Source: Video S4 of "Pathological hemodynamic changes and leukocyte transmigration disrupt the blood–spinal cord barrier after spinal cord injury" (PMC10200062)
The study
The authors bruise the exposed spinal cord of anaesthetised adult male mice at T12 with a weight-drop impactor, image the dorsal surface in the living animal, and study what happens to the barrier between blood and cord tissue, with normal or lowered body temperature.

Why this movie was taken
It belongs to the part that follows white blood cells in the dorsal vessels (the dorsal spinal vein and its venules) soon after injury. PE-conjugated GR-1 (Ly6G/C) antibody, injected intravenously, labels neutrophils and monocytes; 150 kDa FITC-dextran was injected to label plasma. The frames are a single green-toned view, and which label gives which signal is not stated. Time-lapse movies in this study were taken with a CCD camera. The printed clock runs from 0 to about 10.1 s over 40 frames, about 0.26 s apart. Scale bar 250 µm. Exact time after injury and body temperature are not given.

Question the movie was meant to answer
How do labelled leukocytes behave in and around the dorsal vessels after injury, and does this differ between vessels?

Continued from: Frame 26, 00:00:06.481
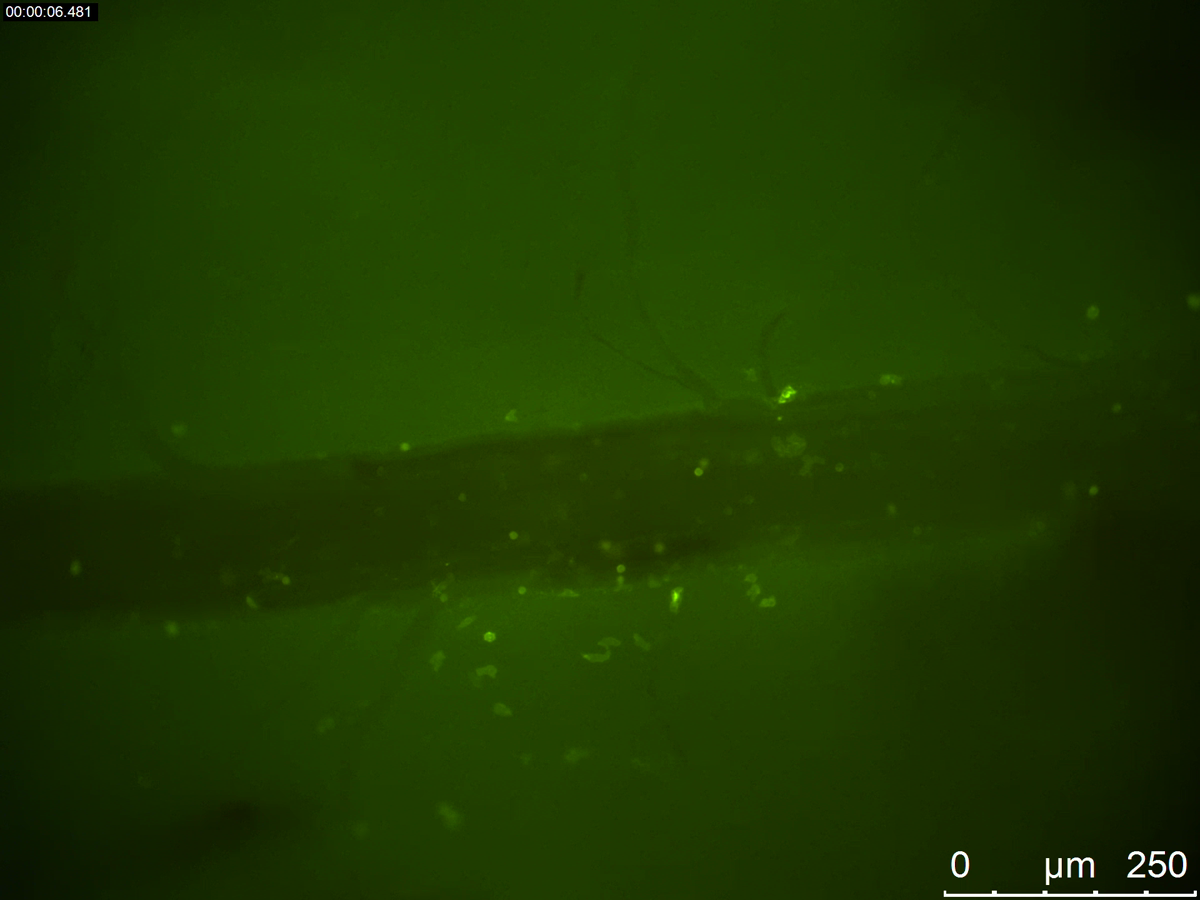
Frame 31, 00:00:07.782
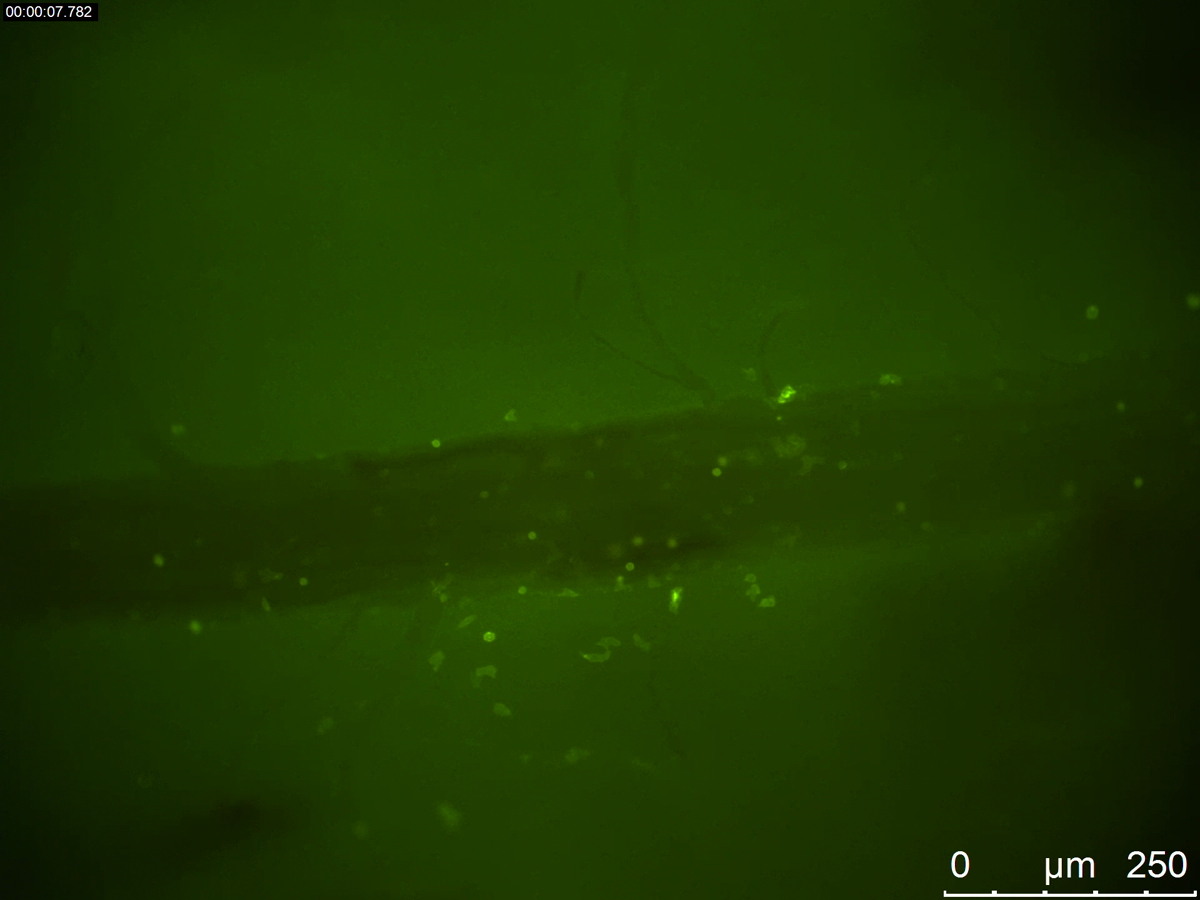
The overtaking pair over mid-vein now rolls in step. Each cell advances about 19 µm in 1.3 s (15 µm/s), so the faster one has slowed and the slower one has sped up. I earlier read their difference as one cell simply having more bonds; a grip that changes from moment to moment now fits better, though local flow or contact between them could also contribute.

Upstream, a cell over the vein covers about 84 µm (65 µm/s, in uneven steps), while rollers closer to the crowded margin move only 14-24 µm. That fast cell is probably tethered only weakly or briefly. On the opposite margin, the cell that jumped earlier now rolls more evenly, at about 24 µm/s, as expected if it was recaptured.

Two rollers are now close to a standstill. The blurred cell caught upstream moves about 13 µm, nearly all of it before 7.3 s, and then scarcely shifts. A faint cell near the opposite margin, which rolled at about 20 µm/s during the first 4 s, now creeps only about 3 µm (2 µm/s). Both fit slow rolling passing toward integrin-dependent arrest, but they have been this slow only briefly. Several compact bodies along the crowded margin stay fixed, consistent with firm adhesion. No cell crosses the wall, and the venules still show no rolling.

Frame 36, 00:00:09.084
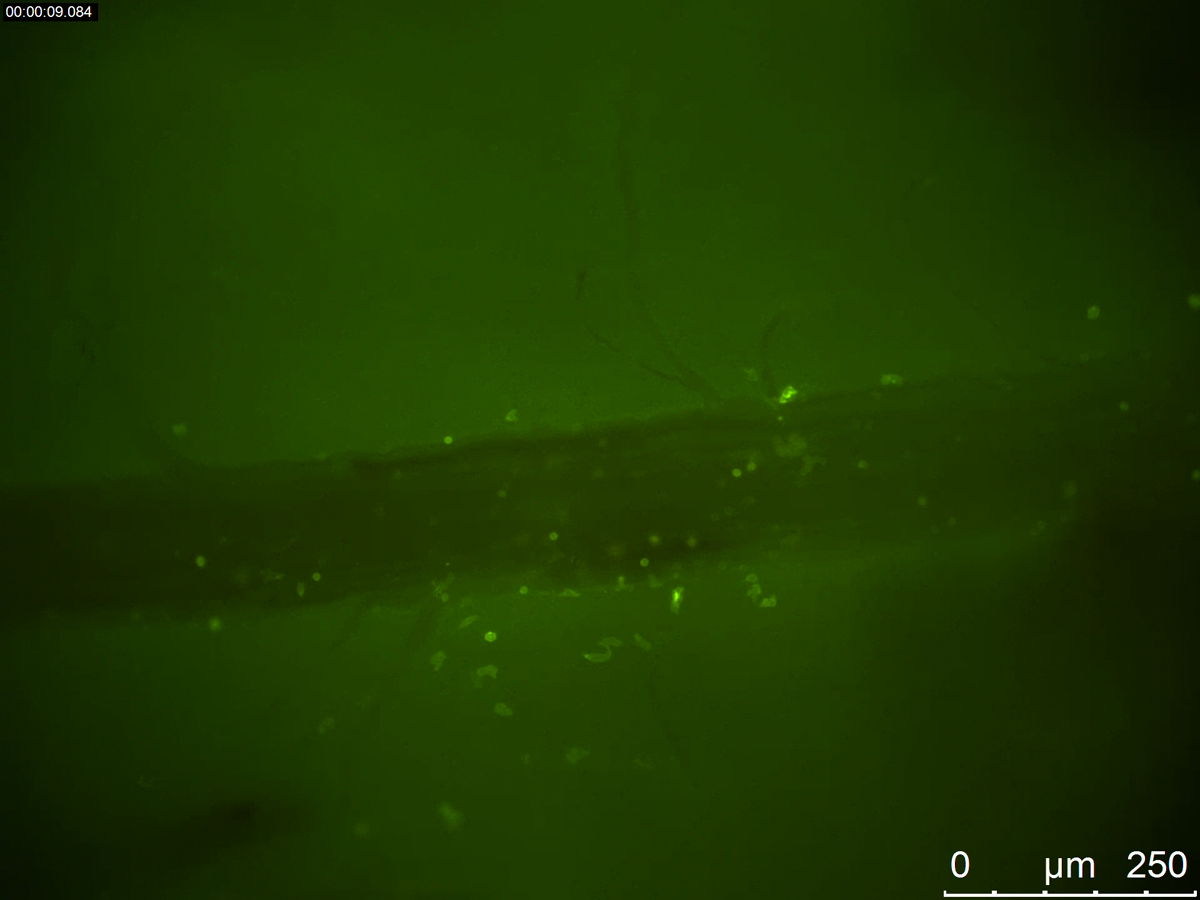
The endothelium keeps shifting its grip on individual rollers, and one leukocyte slows close to a stop. On the margin opposite the crowded one, the cell that jumped earlier advances only about 13 µm in 1.3 s; its speed falls from roughly 20 µm/s to about 5 µm/s. More selectin bonds or early integrin engagement could explain this, but local shear could too, and it is still creeping, so this is not yet arrest.

Over mid-vein, the pair that rolled in step separates again (about 19 versus 30 µm), which argues against any stable coupling by contact. An upstream cell, probably the earlier fast one, covers about 42 µm and slows in the second half. Most other rollers cover 14-26 µm, so speeds are currently more alike.

The blurred cell caught upstream advances only about 2 µm and the faint slow cell near the opposite margin about 2-3 µm, so both remain nearly arrested (2 µm/s or less) while other rollers pass along the same vein. A round body on the crowded margin stays fixed beside moving cells, as firm adhesion predicts. The venules show no rollers, and no cell crosses the wall.

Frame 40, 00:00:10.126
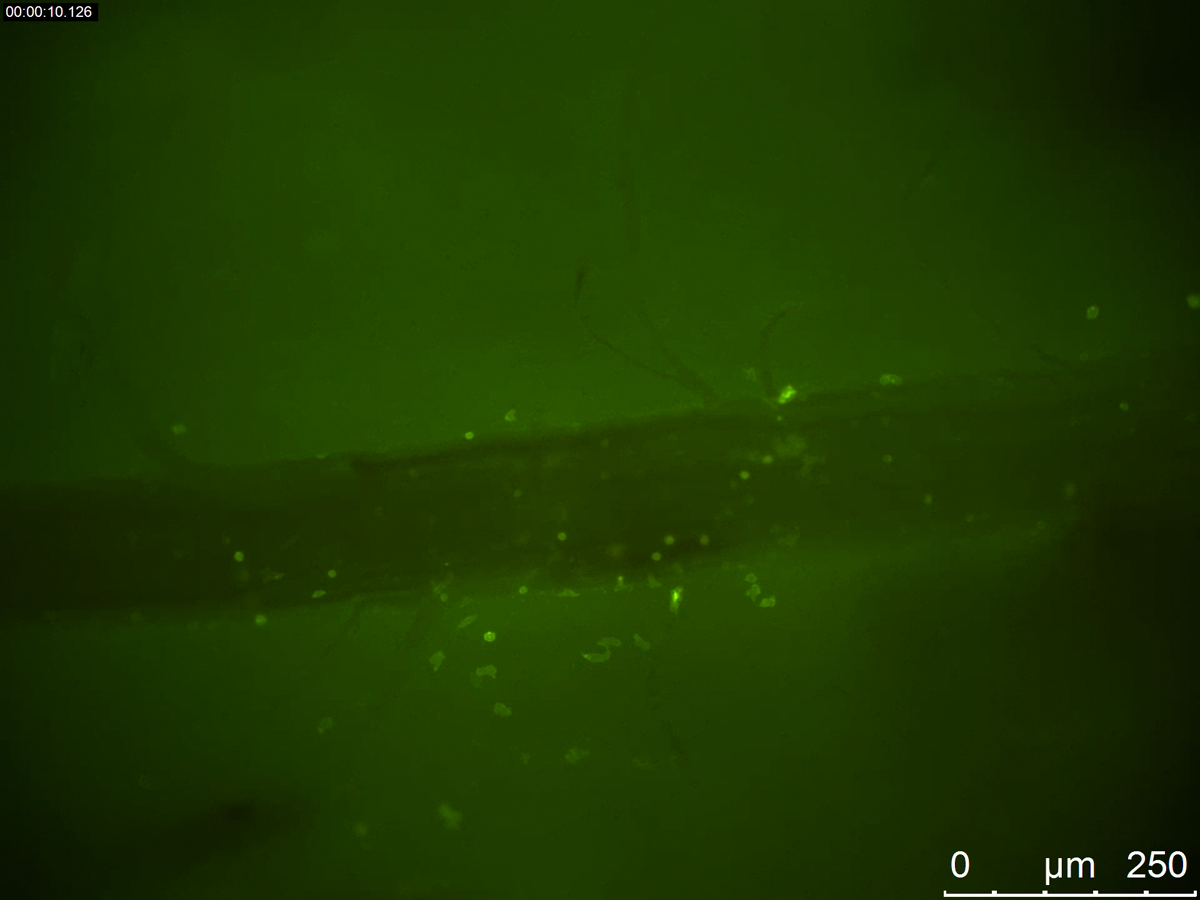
The near-stop reported on the opposite margin in the last note was temporary. The leukocyte there resumes rolling at a steady 20 µm/s or so, covering about 20 µm in 1.04 s, which makes a passing strengthening of its bonds likelier than commitment to arrest.

Upstream on the crowded margin, another cell shows stop-and-go movement. It barely shifts, travels nearly 40 µm in about 0.5 s, then slows sharply, as expected if tethers break and re-form, though uneven local flow could contribute. Nearby, a flattened cell turns from across the vein to along it while advancing about 18 µm, so it is probably tumbling along the wall. Most other rollers cover 7-26 µm.

The blurred cell caught upstream has by contrast stayed nearly still, creeping about 4 µm since 7.8 s, as has the faint slow cell near the opposite margin. They are the closest approach to arrest by cells seen rolling, yet pial studies call a leukocyte adherent only after 30 s in place (PMC3610295). The fixed round body on the crowded margin and the elongated cell upstream still hold position, consistent with firm adhesion. Across these 10 s, rolling is seen only in the vein and no cell crosses the wall, but emigration usually takes minutes, so this movie cannot exclude it.

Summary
Labelled leukocytes, presumably neutrophils and monocytes, roll along the dorsal spinal vein in one direction while blood brings in new ones from upstream. In other inflamed venules, selectin bonds form and break under flow, slowing cells before integrins arrest them (PMC6699825); these molecules are inferred here. Most cells that can be followed average about 4–40 µm/s. Two single-frame lumen streaks, near 2.06 and 4.66 s, are probably free leukocytes moving at 0.6 mm/s or more, so the wall slows the rollers more than tenfold. One mid-vein cell travels about 110 µm over the movie (11 µm/s) and one near the crowded margin about 230 µm (23 µm/s).

The wall's grip varies between neighbours and over time. One mid-vein roller overtakes another by 6.5 s, then both move in step by 7.8 s and separate by 9.1 s. Cells jump about 50 µm near 2.3 s and about 45 µm near 6 s, probably by losing and regaining tethers; the second slows almost to a stop by 9.1 s and resumes by 10.1 s. A blurred cell, probably caught from the stream near 4.9 s, slows to under 2 µm/s after 7.3 s. Several compact or elongated bodies stay fixed, consistent with firm adhesion. Irregular cells outside the vein hold position, and none is seen crossing the wall.

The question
Partly answered. In the vein, labelled leukocytes clearly roll, shown by the displacements between 0, 1.275, 3.878, 7.782 and 10.126 s. Two rollers slow nearly to a standstill, and a smaller group stays fixed throughout, probably adherent; but pial studies require 30 s in place to call a cell adherent (PMC3610295), longer than this movie. No transmigration is seen, but it takes minutes, so it cannot be excluded; nor can the origin of the cells outside be decided.

For the comparison between vessels, rolling appears only in the vein. The venules are few, thin and faint, with unconfirmed flow, so their lack of rollers is suggestive only. Some rolling occurs even in uninjured pial venules of the brain, and it roughly triples within two hours of brain trauma (PMC3610295). Without an uninjured or temperature-matched movie, these frames cannot attribute the rolling to injury or cooling.

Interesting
1. The blurred cell goes from apparent capture to near-standstill in about 2.5 s. A faint cell near the opposite margin slows from about 20 to 2 µm/s more gradually, and a compact cell on the crowded margin creeps about 12 µm, nearly all before 6.5 s. These could be slow rollers turning into arrest. Moderately sure of the motion, unsure of arrest. Test: longer recording with blockade of β2 integrins or E-selectin.

2. A flattened cell on the crowded margin, about twice as long as wide, travels roughly 185 µm from 1.3 to 10.1 s, turning repeatedly between along and across the vein. It could be an activated, deformed leukocyte or one carrying platelets. Fairly sure of the movement, unsure of identity. Test: co-label platelets (CD41), Ly6G and Ly6C at higher magnification.

3. Stationary bright bodies lie where venules join the vein, and irregular cells gather mostly beside one margin. Disturbed flow or locally activated endothelium might favour adhesion and exit there, but resident phagocytes or uneven focus could explain it. Low confidence. Test: map flow, ICAM-1 and P-selectin, with macrophage labelling and imaging for hours.

